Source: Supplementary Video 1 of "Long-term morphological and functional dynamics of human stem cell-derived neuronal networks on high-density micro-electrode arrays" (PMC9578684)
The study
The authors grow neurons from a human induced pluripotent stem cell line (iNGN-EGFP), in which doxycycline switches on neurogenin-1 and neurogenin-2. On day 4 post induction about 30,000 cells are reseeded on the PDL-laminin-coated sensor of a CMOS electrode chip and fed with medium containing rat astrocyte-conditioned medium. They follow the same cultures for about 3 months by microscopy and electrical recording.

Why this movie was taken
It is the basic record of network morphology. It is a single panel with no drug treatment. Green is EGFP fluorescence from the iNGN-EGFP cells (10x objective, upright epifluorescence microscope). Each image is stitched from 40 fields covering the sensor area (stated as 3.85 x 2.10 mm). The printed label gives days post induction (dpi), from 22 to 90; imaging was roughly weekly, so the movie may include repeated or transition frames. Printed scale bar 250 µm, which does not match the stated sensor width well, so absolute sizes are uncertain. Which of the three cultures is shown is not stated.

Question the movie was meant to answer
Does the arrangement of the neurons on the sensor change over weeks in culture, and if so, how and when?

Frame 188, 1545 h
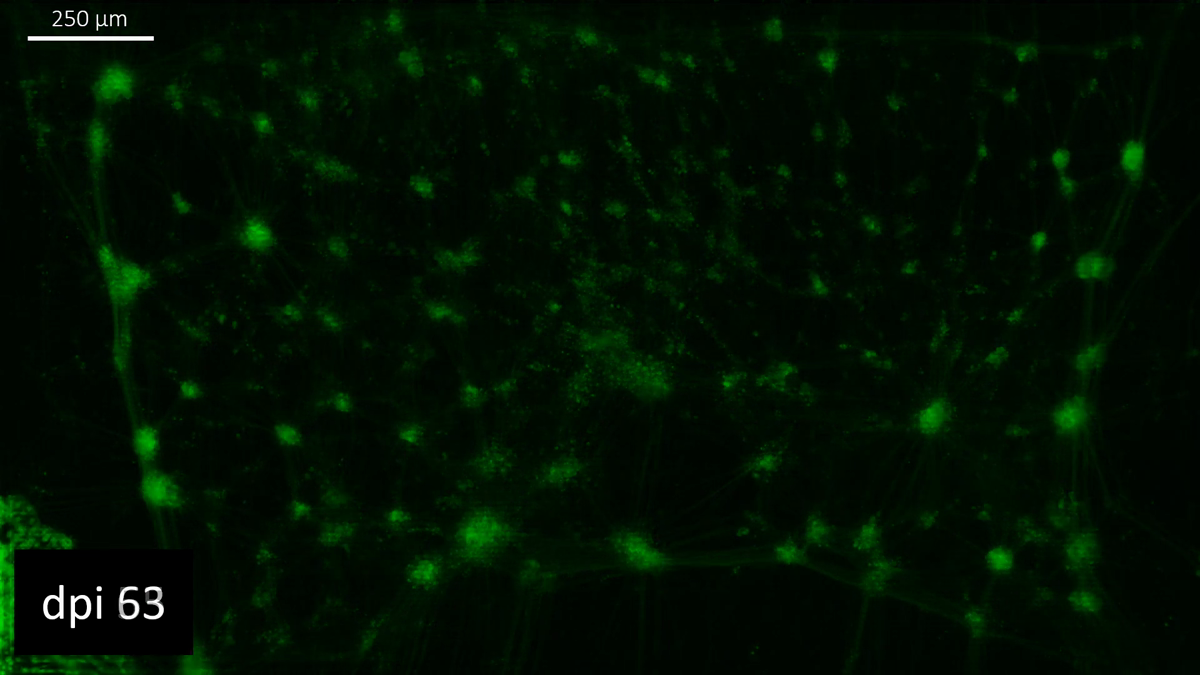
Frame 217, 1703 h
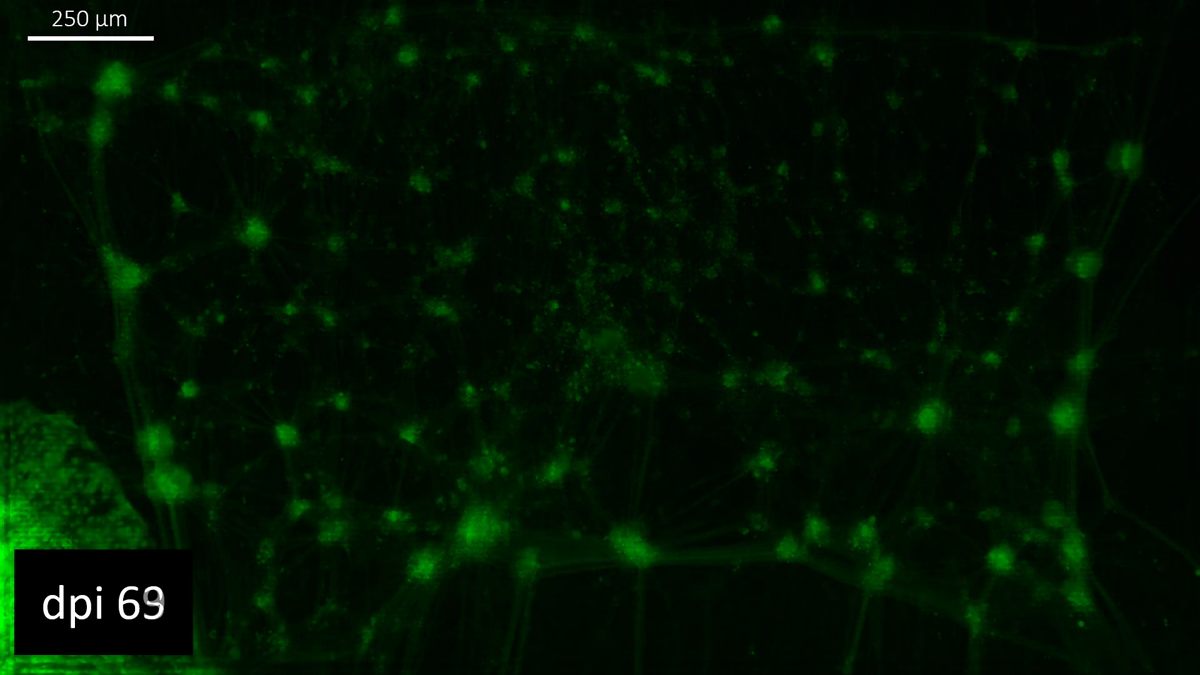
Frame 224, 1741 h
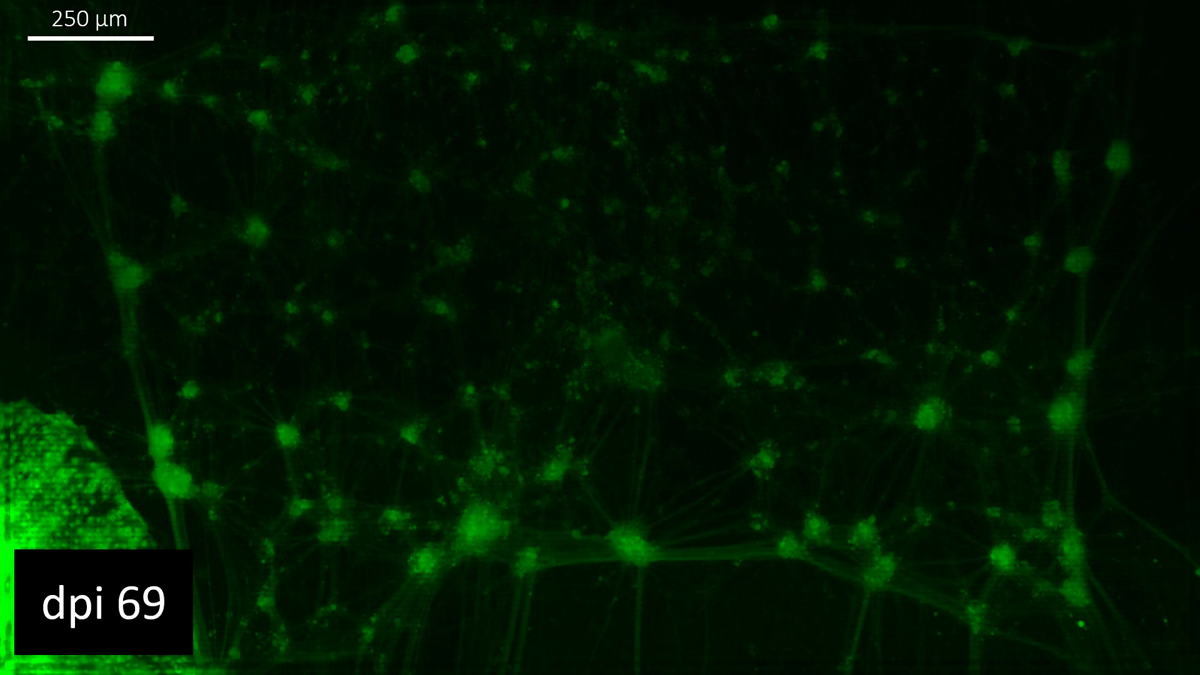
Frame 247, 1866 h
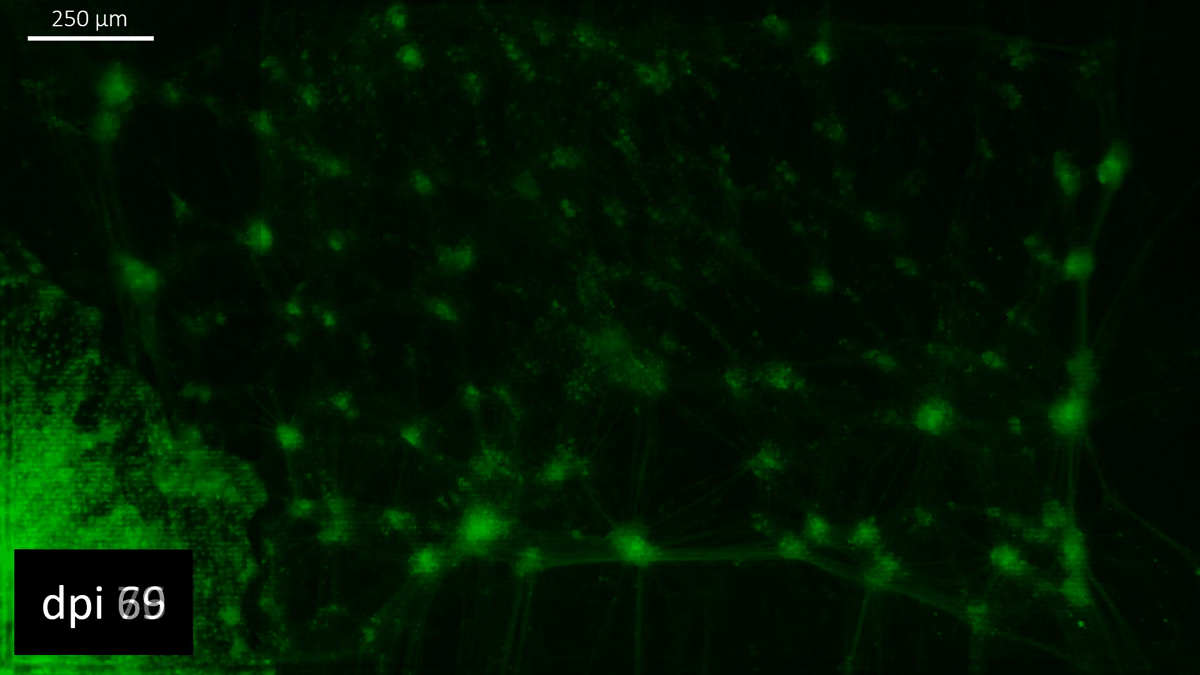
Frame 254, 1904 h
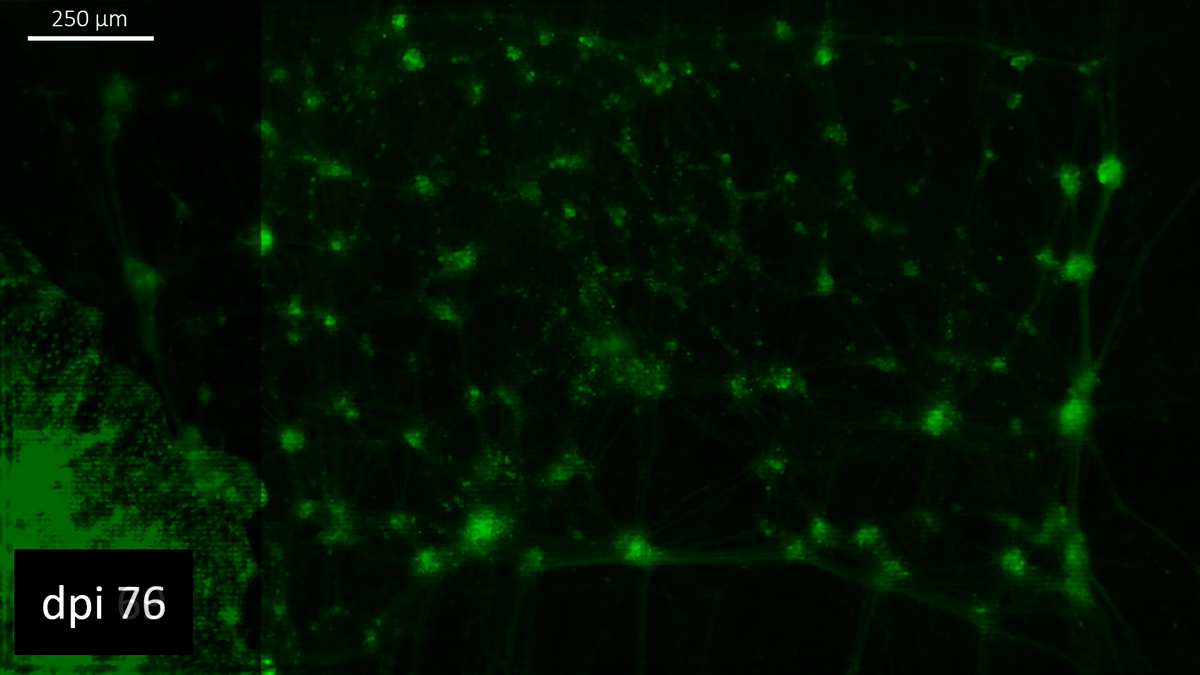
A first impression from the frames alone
A dense EGFP sheet appears late in a supposedly postmitotic culture and spreads over the network. Seen: a sharp-edged, closely packed EGFP sheet is present by dpi 63. It gains area on several sides by dpi 69 and 76, overruns the lower left cable, and covers the corner by dpi 83-90. Known: iNGN cells normally stop dividing within days of induction, and the lineage reporter makes a rat astrocyte origin unlikely. Inference: the sheet could be a residual or reverting proliferative population, collective migration of an off-sensor mat, or a loosened mat. The multi-sided gain and lobed margin fit active spreading better than rigid drift. If it is proliferative, a small escapee pool can stay hidden for about two months and then confound long-term recordings.

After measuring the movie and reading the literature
Late green cell sheet overgrows neurons on chip
In one three-month human stem-cell-derived neuron culture, a bright packed cell sheet enters a corner of the chip between days 55 and 63 and spreads over the network, and two sharp electrical hot spots in its path disappear while dim, broad patches appear; overgrowth by leftover stem cells, a hazard the same lab has already named, is the likeliest cause but was not tested.

First, what is missing: no marker, nuclear label, optical section or second culture is available, so division, identity and layering are untested.

Neurogenin-induced neurons are expected not to divide, so a growing EGFP sheet in month three needs explaining. The movie has about ten real images joined by fades. At dpi 22-55 the visible lower-left corner holds only neurons, the cable and, from dpi 28, bright material at the sensor edge. On all four later dates a sharp-edged sheet is there. Its visible area is 0.028, 0.199, 0.625 and 0.921 mm2 at dpi 63, 69, 76 and 90. Its upper edge advances about 50-60 um/day, then slows to 11. The dpi 83 stage named by the first reader is a fade.

This is not stage drift: the remaining network moves a few pixels and keeps its pattern, while six sheet patches have no common displacement; one of eight control patches also mismatched. Much of the packed look at dpi 76-90 is the electrode lattice, so cell size and type cannot be read. Brightness is unreliable at dpi 76.

The activity movie of the same array shows a local change. Two cable hot spots present at dpi 69 are gone by dpi 76, and dim, broad patches appear. These fill 8-18% of readable electrodes in the final footprint at dpi 76-90, none at dpi 63-69, 0.2% or less elsewhere, and at most 3.3% in a mirrored area. But the sheet alone is not enough: at dpi 69, 537 covered electrodes showed no broad signal, and at dpi 76 only 12.7% of covered electrodes did. Neurons lifted above a cell layer would fit; sealing, sheet activity, cluster rearrangement or, for the straight-sided dpi 90 block, a recording artefact also might.

The favoured cause is escape from induction: doxycycline lasted four days and Ara-C was given once, at 3 dpi. The same lab's earlier paper says undifferentiated stem cells would otherwise grow over the postmitotic neurons, so the central idea is ordinary knowledge in this system. Migration of an off-sensor mat could give much the same picture.

The source paper shows the sheet in Figure 2A and the broad signal in Figure 2C; I found no comment in the parts read. Supplementary picture pages and Figures 3-6 were not viewed. The spread is firm in one culture; proliferation is likely but not demonstrated; what is left as new is one dated example with an overlapping electrical change.

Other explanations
1. Collective migration or spreading of an off-sensor EGFP+ mat with little division: 22%. For: bright mass at that edge from dpi 28; 50-60 um/day is feasible for migration; late slowing. Against: the mass looks like a cable/cluster, and the sheet stays dense while gaining at least 0.7 mm2 in the field.
2. Detached neuronal mat sliding or unfolding: 12%. For: three of six chips detached; the corner is under cable tension. Against: no common displacement of sheet texture in 6 of 6 patches (limited test), lobed margin, intact network elsewhere.
3. Contaminating or autofluorescent cells or debris: 5%. Single GFP channel, so autofluorescence is not formally excluded.
4. Stitching, exposure or fade artefact: 1%. Seams distort brightness at dpi 76, but the sheet persists over four dates and the electrical map changes there.
For the broad electrical signal: (a) neurons lifted off the electrodes by a cell layer, so distant sources reach many electrodes; (b) sheet over axons changing electrical sealing; (c) active cells of the sheet; (d) ordinary cluster enlargement or rearrangement; (e) recording or reference artefact, especially the straight-sided dpi 90 hot block. These were not separated; (a) is preferred only by inference.

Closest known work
NEAREST, opened at keyword passages: PMC9008225, same lab and iNGN system: Ara-C is given to remove undifferentiated hiPSCs that would otherwise grow over the postmitotic neurons over time. Same: the proposed process and cause. Left as new: one imaged, dated example with area and front speed, and its overlap with a local change in an electrode map.
PMC10985965 (opened at passages): Ngn2 neurons given Ara-C to arrest proliferation and remove non-neuronal cells; short culture, no overgrowth record in passages read.
PMC5215418 (opened at passages): iNGN cultures to 112 days with astrocytes, introduced as a nearly pure neuronal population; no overgrowth in passages found.
PMC8906639 (abstract in search only): glia overgrow rat hippocampal neurons, with AraC/FUdR as remedy; same kind of hazard, other cells.
The searches made (eight in all) found no paper showing sharp HD-MEA signals replaced by broad ones under an invading sheet; they match only titles and abstracts of open papers.

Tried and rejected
Fixed thresholds failed at dpi 76 because the left tile is scaled differently; replaced by per-date thresholds. Dot spacing as a cell-type clue was rejected because the electrode lattice contaminates it. Rigid transport was tested by patch correlation and not supported, but the test is limited. Morphology-activity registration is weak to moderate (r 0.14-0.48, offsets up to 11 px), dpi 83 activity has no same-day image, and the dpi 76 pair was not registered, so fine edge-to-signal alignment is not claimed. Measurements against the electrical reading: no broad signal in 537 in-sheet electrodes at dpi 69 (active fraction 0.026, below the 0.080 outside), only 12.7% of in-sheet electrodes broad at dpi 76, the upper-left mirrored control also gaining activity (0.084 to 0.200) and some broad signal (0.018-0.033), and a fall of broad signal from dpi 83 to 90 (0.182 to 0.125).

